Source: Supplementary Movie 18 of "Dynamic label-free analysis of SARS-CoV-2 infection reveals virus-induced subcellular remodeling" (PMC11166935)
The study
The authors film living human U2OS cells by label-free holotomographic microscopy, which maps refractive index, and use machine learning to detect organelles and follow them during SARS-CoV-2 infection.

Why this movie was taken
It is a virus-free control. The cells (called U2OS-ACE2 in the caption) express Syncytin-1, a protein that makes cells fuse, so that effects of fusion can be told apart from effects of infection. Right panel: refractive index in grey, each image a maximum projection from -2 to +6 µm around focus. Left panel: the same field with computed masks: nuclei cyan, nucleoli magenta, mitochondria red, lipid droplets green; thin pale lines appear to be the cell segmentation outlines. The colours are software predictions, not dyes. One image every 12 min; the printed clock runs from 00h00 to 35h00. How its zero relates to the start of Syncytin-1 expression is not stated. Scale bar 20 µm.

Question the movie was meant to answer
How do cells expressing Syncytin-1, and their nuclei, nucleoli, mitochondria and lipid droplets, behave over time without virus?

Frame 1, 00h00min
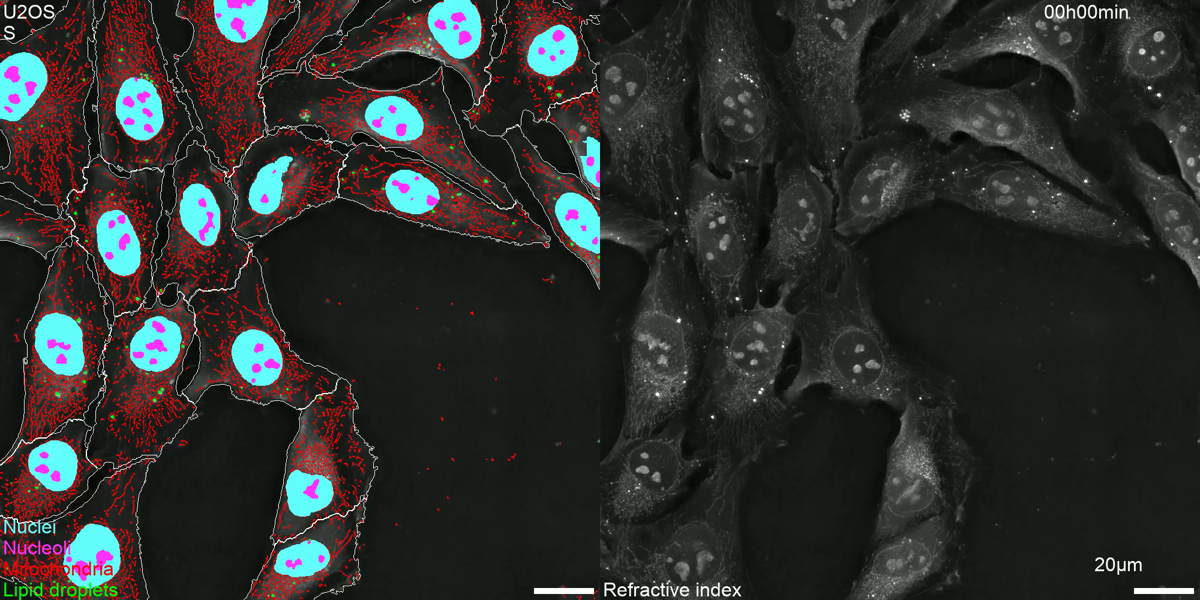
These human osteosarcoma-derived cells are still mostly separate individuals: nearly every outlined cell whose nucleus is in view has just one, so there is no clear syncytium yet. Syncytin-1 is an endogenous retroviral envelope protein that, in the placenta, helps trophoblasts fuse. From other work, it binds receptors such as ASCT2 on a neighbour and drives the two plasma membranes together, so fusion needs cell contact. That opportunity exists here, because the spread cells touch along borders and thin bridges while also facing open substrate. If membranes merge, nuclei and cytoplasm should pool, showing what fusion alone does to organelles without virus.

Contrast comes from refractive index, which rises with local molecular density. Nucleoli, the ribosome-building sites packed with RNA and protein, stand out as several dense bodies within smooth oval nuclei; one ragged nucleus is probably a mask error, since the unmasked image shows a smoother oval. Mitochondria form short rods and threads, crowded near nuclei and often radiating toward the periphery, probably along microtubules. Lipid droplets, the stores of neutral fat, are small and sparse. No cell is evidently rounded for division or dying. The layer looks healthy and interphase, although Syncytin-1 may already be at the surface, which this label-free image cannot reveal.

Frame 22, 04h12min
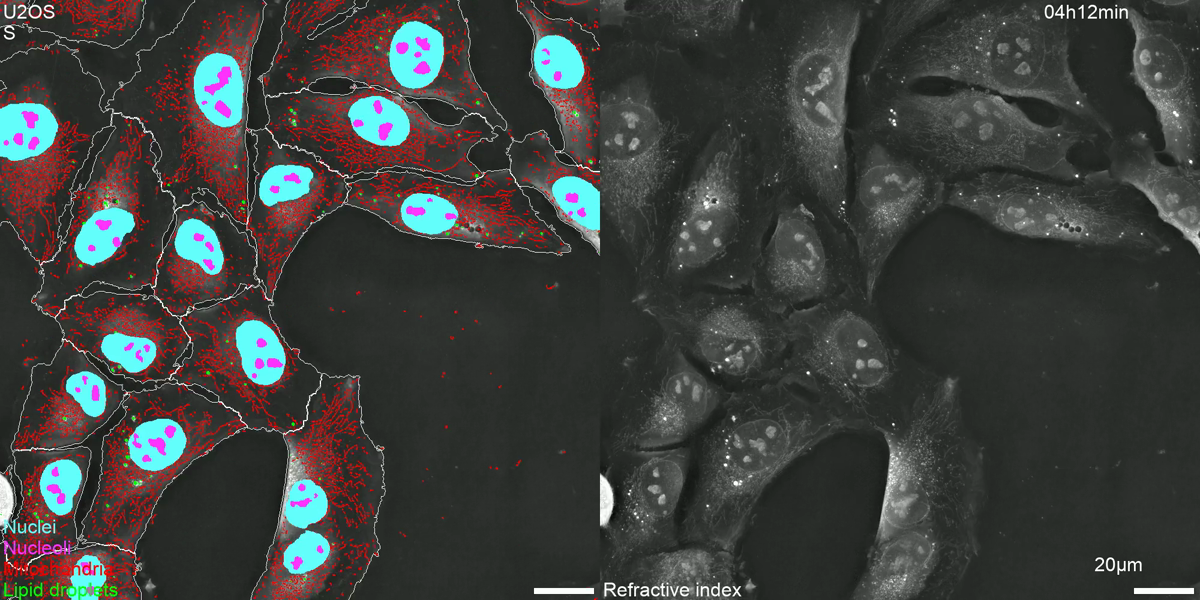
The cells are still cycling: one at the left of the group went through mitosis while its neighbours kept crawling. By 00h48 it had pulled in and become denser; at 01h24 it was a compact, two-lobed body, probably in cytokinesis. By 02h00 the two daughters were respreading, and by 02h48 each had a nucleus with nucleoli. Nucleoli disassemble in mitosis and are rebuilt as ribosomal RNA synthesis restarts, so recovery here is quick. A dense, rounded cell now at the left edge may also be dividing.

No fusion is evident yet. The closest pair lies beside the large gap: their nuclei have moved together and the border drawn between them earlier is missing. A thin dark seam still runs between them in the refractive-index view, however, and the upper cell's cytoplasm stays denser, so they are probably two touching cells whose outline the software missed. Both nuclei keep nucleoli, and their mitochondria remain threadlike. A spindle-shaped neighbour gained small low-index spots near its nucleus, probably fluid-filled vacuoles.

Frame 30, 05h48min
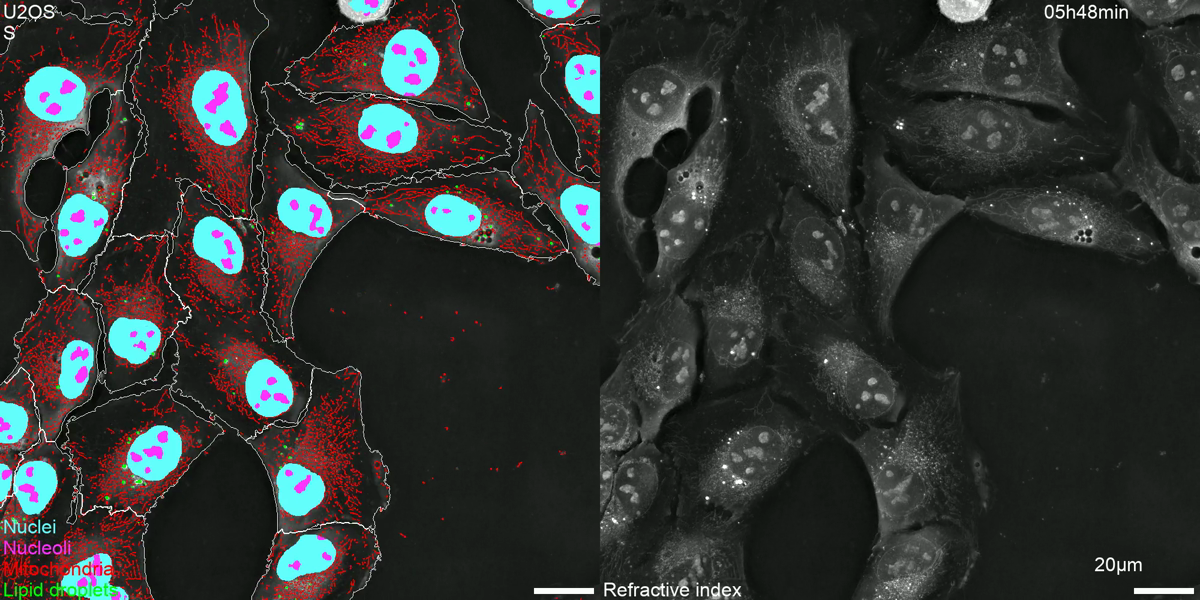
The upper-left cell and its slender, vacuolated neighbour are drawing apart while staying linked by fine strands. The slender cell narrowed and a cleft opened between them by 05h12; from 05h36 thin bridges cross that cleft and divide it into rounded gaps, with no border drawn across them. These are probably retraction fibres and last adhesions left as the two margins withdraw. A few fused contacts would look similar, but the slender cell keeps denser, more granular cytoplasm, which argues against mixing. Both nuclei remain apart, with nucleoli intact and mitochondria still threadlike.

The pair beside the large gap is plainly two cells: their border is drawn again by 04h24 and their nuclei have since moved apart.

The dense cell at the left edge showed two lobes at 04h24, and two new nuclei entered view there as the cytoplasm flattened, supporting division. Another dense, rounded cell has appeared at the top edge, possibly in mitosis. The vacuoles in the right-hand spindle cell persist as a clearer cluster, so they are not transient.

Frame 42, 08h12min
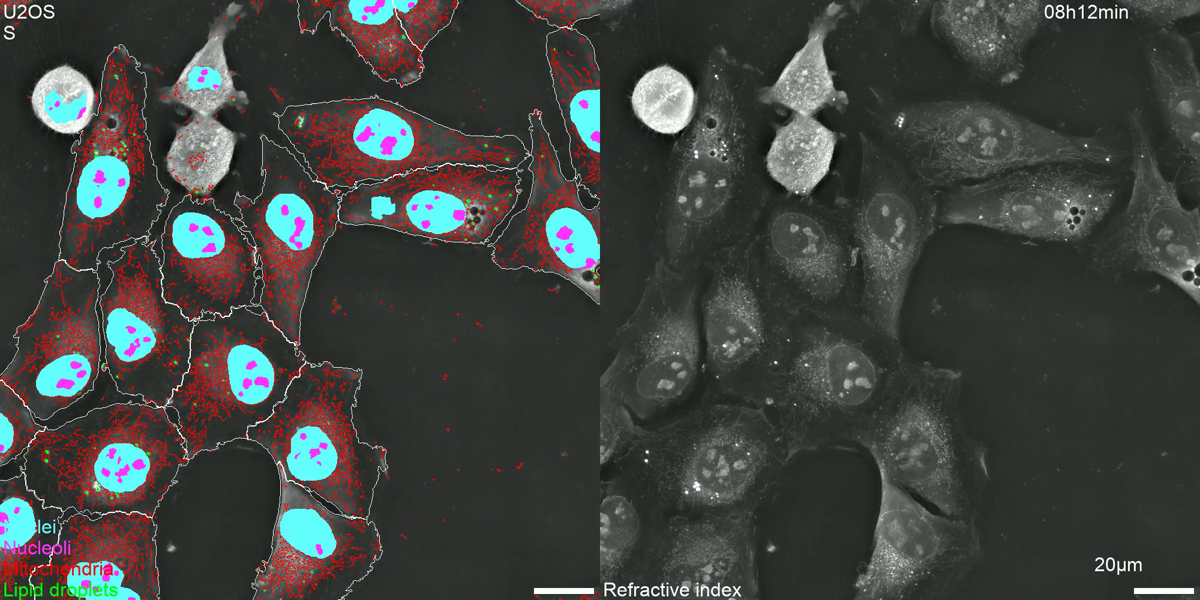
Division dominates this interval, and its timing argues against fusion. Three flat cells enter mitosis one after another. The upper-right cell is round at 07h00, split by 07h24 and respreading as two daughters by 07h48. The large upper cell, flat at 07h00, has rounded by 07h24, pinched by 07h48, and its daughters are now pushing out protrusions. The upper-left cell has just rounded, with a pale band across it that is probably its metaphase plate. Rounding probably reflects actomyosin tension and rising pressure as adhesions are released; nuclear and nucleolar masks are unreliable in such dense cells.

The upper-left cell and its slender neighbour are separate despite the strands between them. The neighbour stayed flat, with an intact nucleus, nucleoli and vacuole, while the other rounded up alone. In experimentally fused cells, mitotic cytoplasm usually drives interphase nuclei to condense too. Elsewhere, cells keep single nuclei and threadlike mitochondria, so no syncytium is evident.

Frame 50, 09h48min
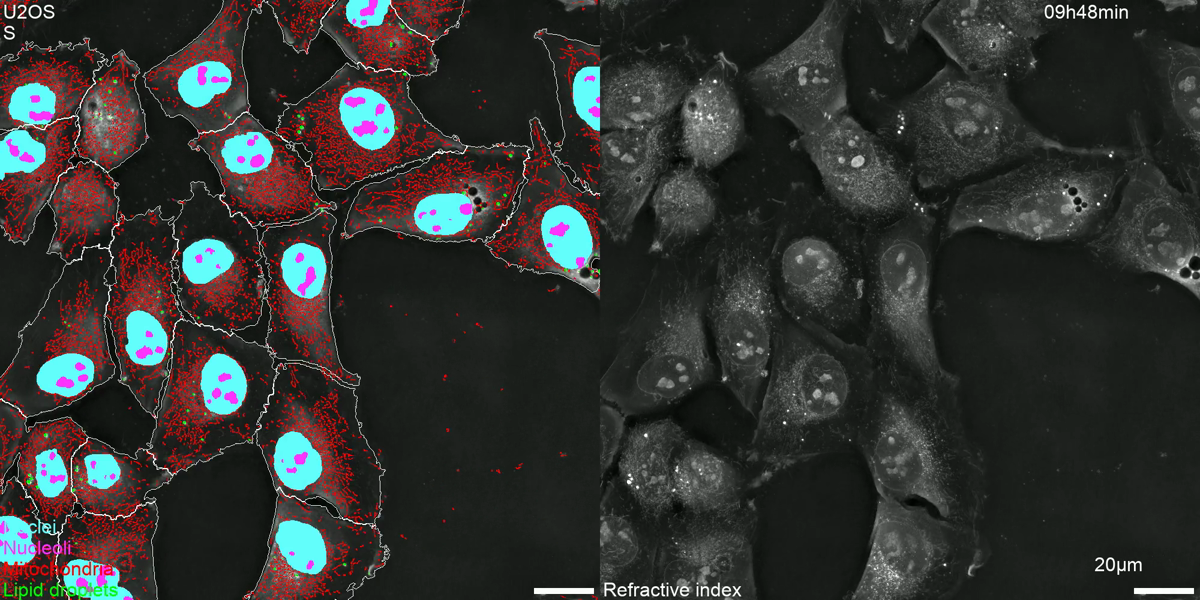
The mitotic wave continues, with each cell dividing on its own schedule. The upper-left cell, in metaphase at 08h12, is two round daughters by 08h24; they flatten by 08h48 and have separate nuclei with nucleoli by 09h12. Its slender neighbour, still flat at 09h00, is round by 09h24, has two dense bands apart at 09h36, probably anaphase chromosomes, and is two small daughters by 09h48. That lag of about 70 minutes further weakens the case for fusion, because shared cytoplasm tends to synchronise mitosis.

The slender cell's daughters inherit unequally: the upper one keeps the vacuole and most of the dense granules, probably because they already lay at that end. Neither has a masked nucleus yet, so re-forming nuclei probably still lack contrast.

The lower-left cell rounds between 08h48 and 09h12, has split into two by 09h24 and shows nucleoli in both daughters by 09h48. Interphase neighbours keep single nuclei and threadlike mitochondria, so there is still no convincing syncytium.

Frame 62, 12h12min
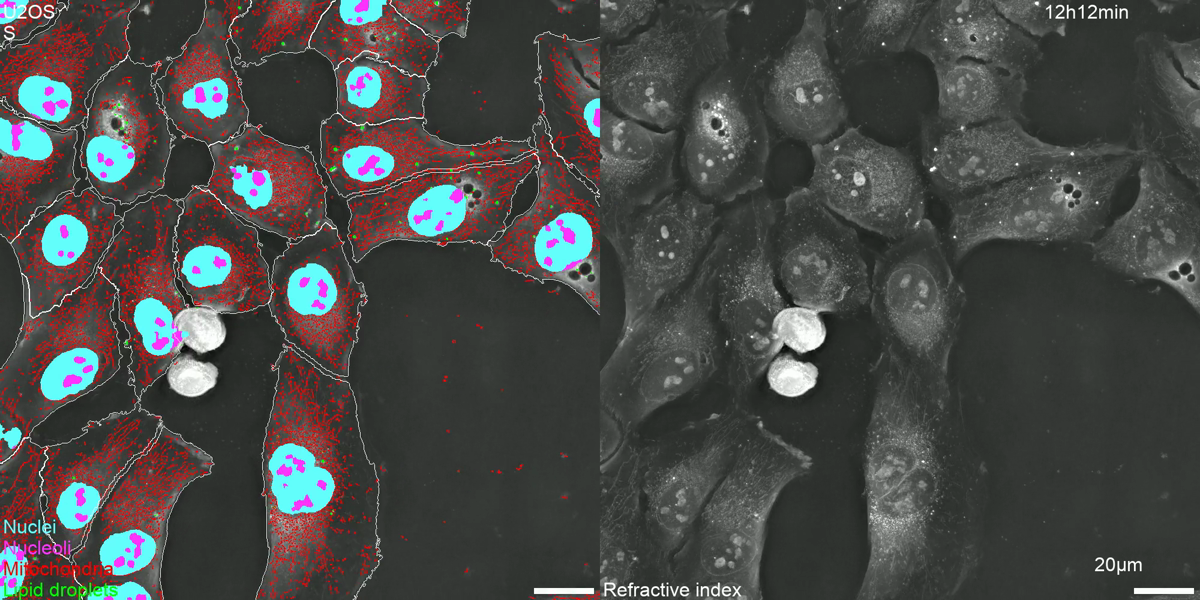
The two cells beside the large gap have probably fused, giving the best syncytium candidate so far. A cleft still separated them at 11h00. By 11h24 it had closed and their nuclei had drawn near each other, and by 11h48 the drawn border was gone and the nuclei touched. Now the nuclei are pressed together in one elongated cell, with mitochondria on both sides of the pair and nucleoli intact. If Syncytin-1 opened the membranes, the nuclei probably gathered along shared microtubules, pulled by dynein, as happens in other syncytia. Overlap could still mimic this, as an earlier pair did, so the nuclei must stay together.

Division continues alongside. The upper-right cell had retracted and become dense by 10h36, was splitting by 11h00, and its daughters had nuclei again by 11h24. The central cell, flat at 11h24, was round by 11h48 and is now two dense daughters. The slender cell's daughters regained nuclei and nucleoli by 10h12, confirming normal exit from mitosis; the upper one's vacuole persists.

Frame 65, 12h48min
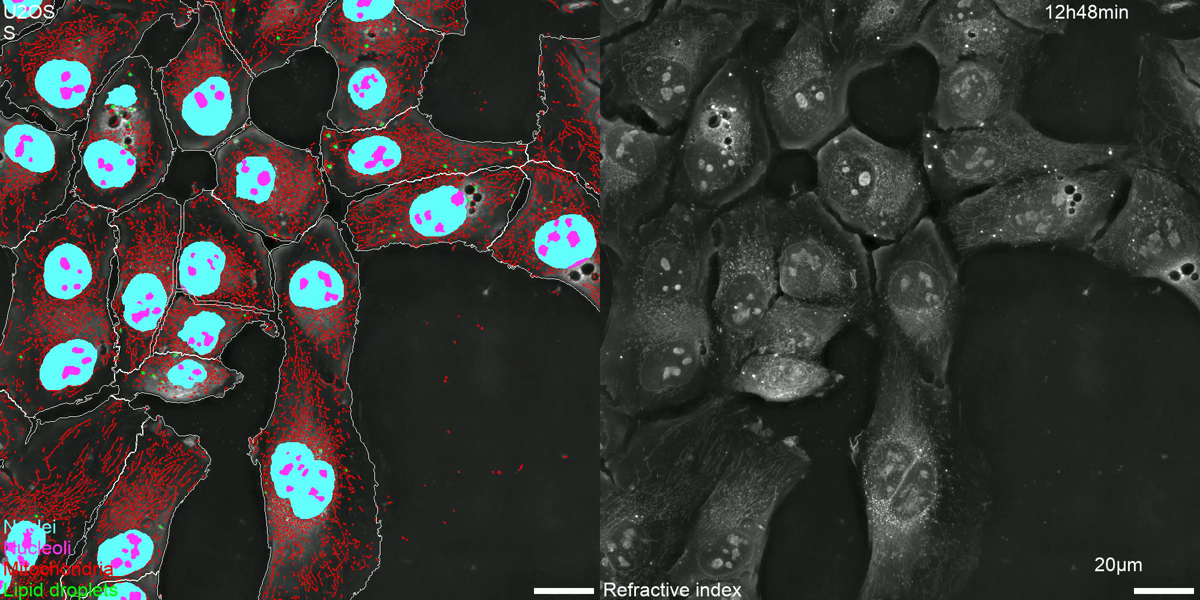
Fusion is probably spreading, with a second pair now joining at the left of the group. The border drawn between these two cells at 12h12 is gone from 12h24 onward. Mitochondria fill the cytoplasm between their nuclei, which draw steadily closer, from roughly 45 to 30 µm apart. Merged cytoplasm would let microtubule motors gather the nuclei this way, though two overlapping cells moving together remains possible. Nucleoli and threadlike mitochondria are unchanged.

The pair beside the large gap keeps its nuclei pressed together, which strengthens the case for fusion. The distinct seam between them in the refractive-index view suggests that the nuclei adjoin without merging. The border to the cell above has just disappeared, so a third partner may be joining, but one frame is weak evidence.

The central cell's daughters exit mitosis quickly: the upper one spreads first, by 12h24, and both have nuclei with nucleoli by 12h48. Mitochondria become traceable as their cytoplasm thins.

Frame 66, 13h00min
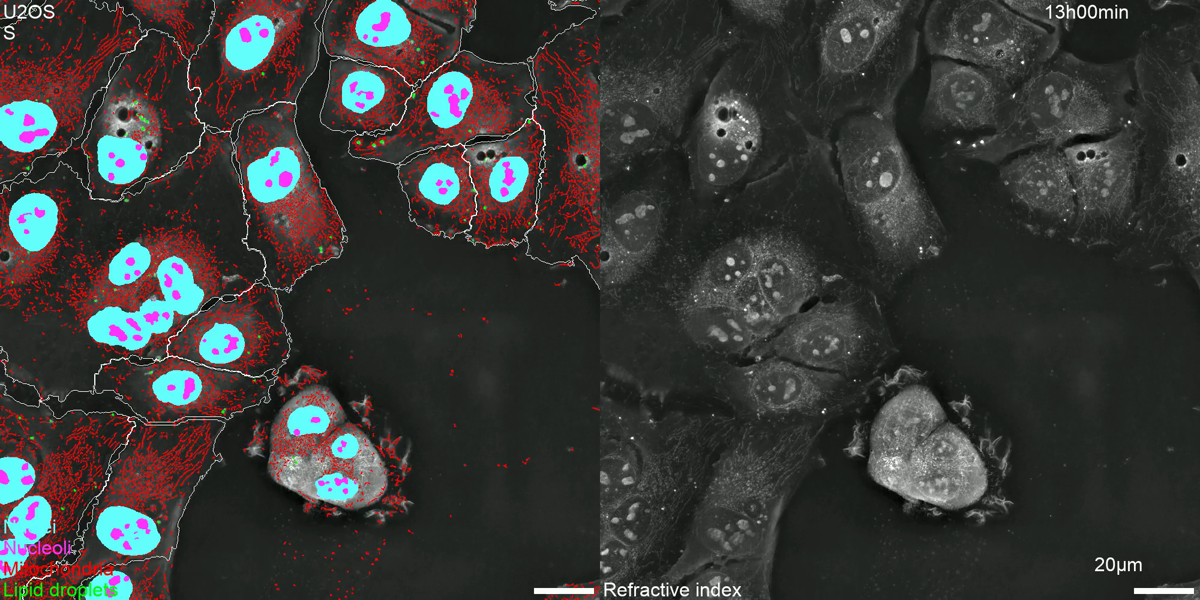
Fusion has now produced a clear syncytium. The fused left pair and neighbouring cells have lost their shared borders, and five nuclei lie in one broad cell: four, with nucleoli, pressed into a cluster and a fifth standing apart. Short mitochondria crowd around the nuclei, leaving a wide, organelle-poor margin. Microtubule motors probably pull nuclei and mitochondria to a common centre once cytoplasm is shared. Two small cells, probably the central cell's daughters, touch it but remain outside.

The fused cell beside the large gap is now a dense, lobed mass ringed by curled remnants, probably retraction fibres. A deep cleft cuts into it, and its small nuclei already hold nucleoli. It resembles daughters re-entering interphase after earlier divisions, so this fused cell has probably just been through mitosis; contraction or stress could look similar.

The right-hand vacuolated cell has probably divided too, with two smaller nucleated cells in its place. Far more time than the clock's 12 minutes must have passed: the whole layer is rearranged, and both sister Syncytin-1 recordings jump at the same clock time. This recording gap hides the fusions and divisions, so speeds cannot be judged here.

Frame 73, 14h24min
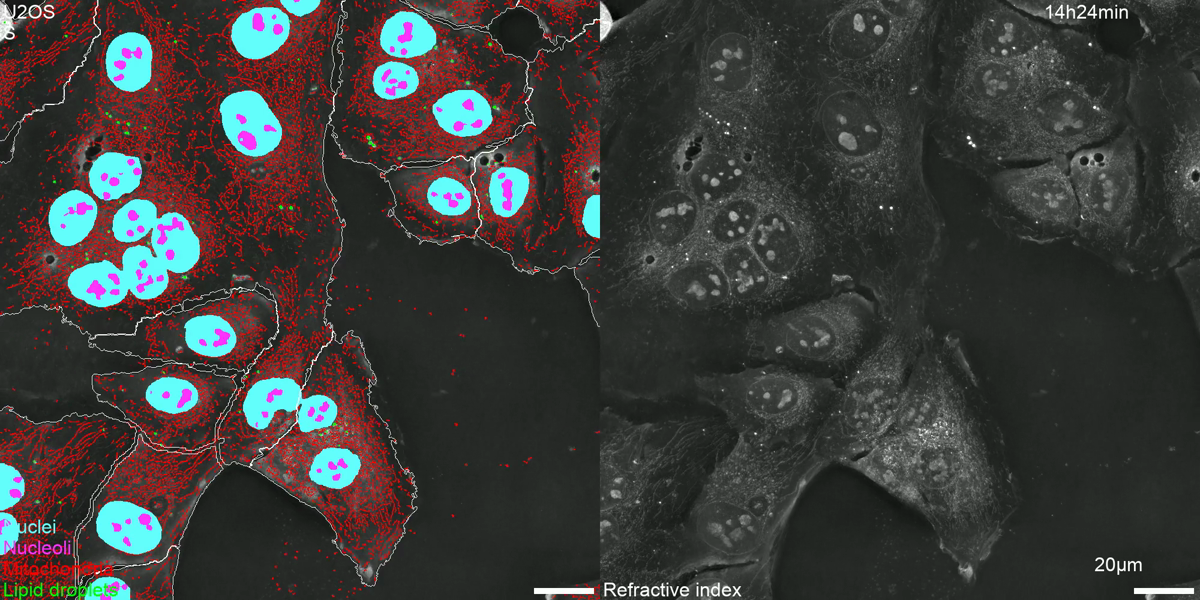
The syncytium is growing by recruiting neighbours, and it now holds about nine nuclei within one outline. The vacuolated cell joins first: its border disappears by 13h24 as its dense cytoplasm thins, probably by mixing and flattening. The elongated cell joins between 13h36 and 14h00. Syncytin-1 would explain this, since fused membrane could still display the protein to each new neighbour. The vacuolated cell's nucleus moves toward the central cluster, while newer nuclei remain distant. Mitochondria now fill much of the formerly empty margin, so organelles are sharing the enlarged cytoplasm. Nuclei touch but stay separate, with nucleoli intact. The two small cells below remain outlined and unfused.

The dense, lobed mass flattens and comes apart, as expected after mitosis. Its cleft becomes a full border by 14h00, cutting off an upper cell with one large nucleus containing many nucleoli. At 14h24 that cell's outline has just opened toward the syncytium, and mitochondria run across without a break, so it may be fusing soon after forming. In the upper-right group, two nuclei have drawn together and borders among three cells have vanished, but the last border went only in this frame, so fusion there is provisional.

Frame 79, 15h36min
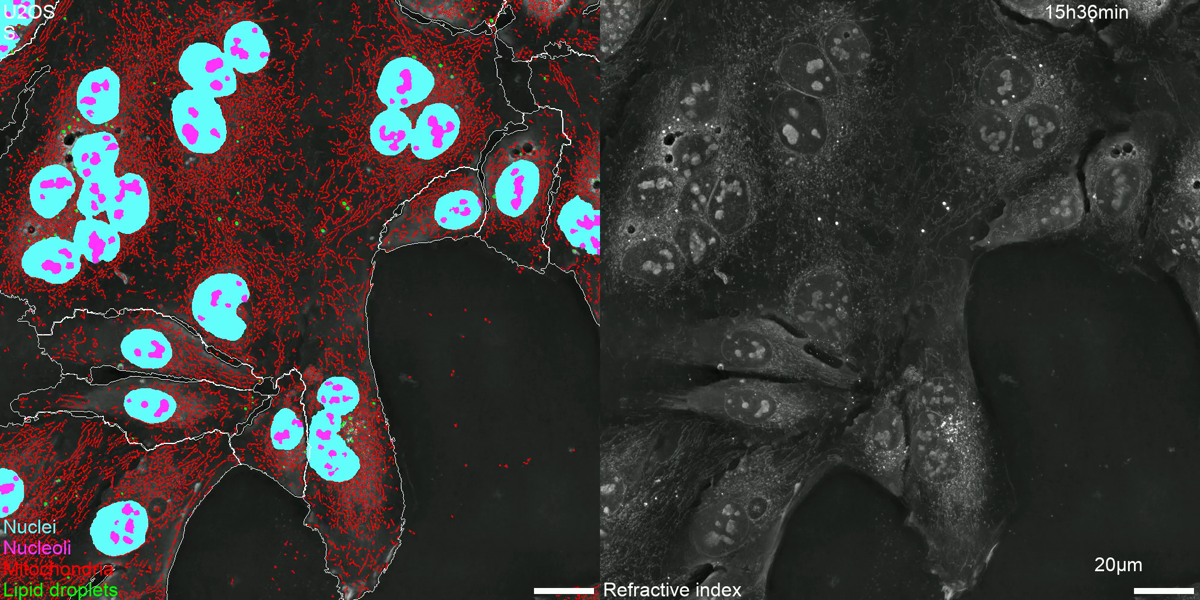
The syncytium grows sharply by absorbing neighbours on two sides. Its advancing edge reaches the upper-right group by 14h48, and the border between them is gone from 15h00 onward. That group's three nuclei then tighten into a touching triad, supporting their fusion. On the other side it takes in the upper cell cut off from the dense mass: that cell's large nucleus leaves its sisters, crosses the former boundary and travels about 37 µm inward, which contact without fusion would not explain. Its notched outline is a mask error, since the nucleus looks round, with many nucleoli. About 14 nuclei now share the cytoplasm.

The dense mass has meanwhile resolved into three cells, because a new cleft from 14h48 separates a small single-nucleus cell from a multinucleate one. Three products suggest a multipolar division. Cells made by fusion carry doubled centrosomes, which can cause this when they fail to cluster (PMC3208627). The multinucleate cell loses its upper border at 15h00, but its cytoplasm stays denser and its nuclei stay put, so its fusion is unproven.

Nuclei gather for now into several clusters, including a chain of three. Short mitochondria occupy the newly shared cytoplasm, and nucleoli persist. The upper of the two small cells briefly loses its outline, but by 15h36 a real cleft separates it from the syncytium.

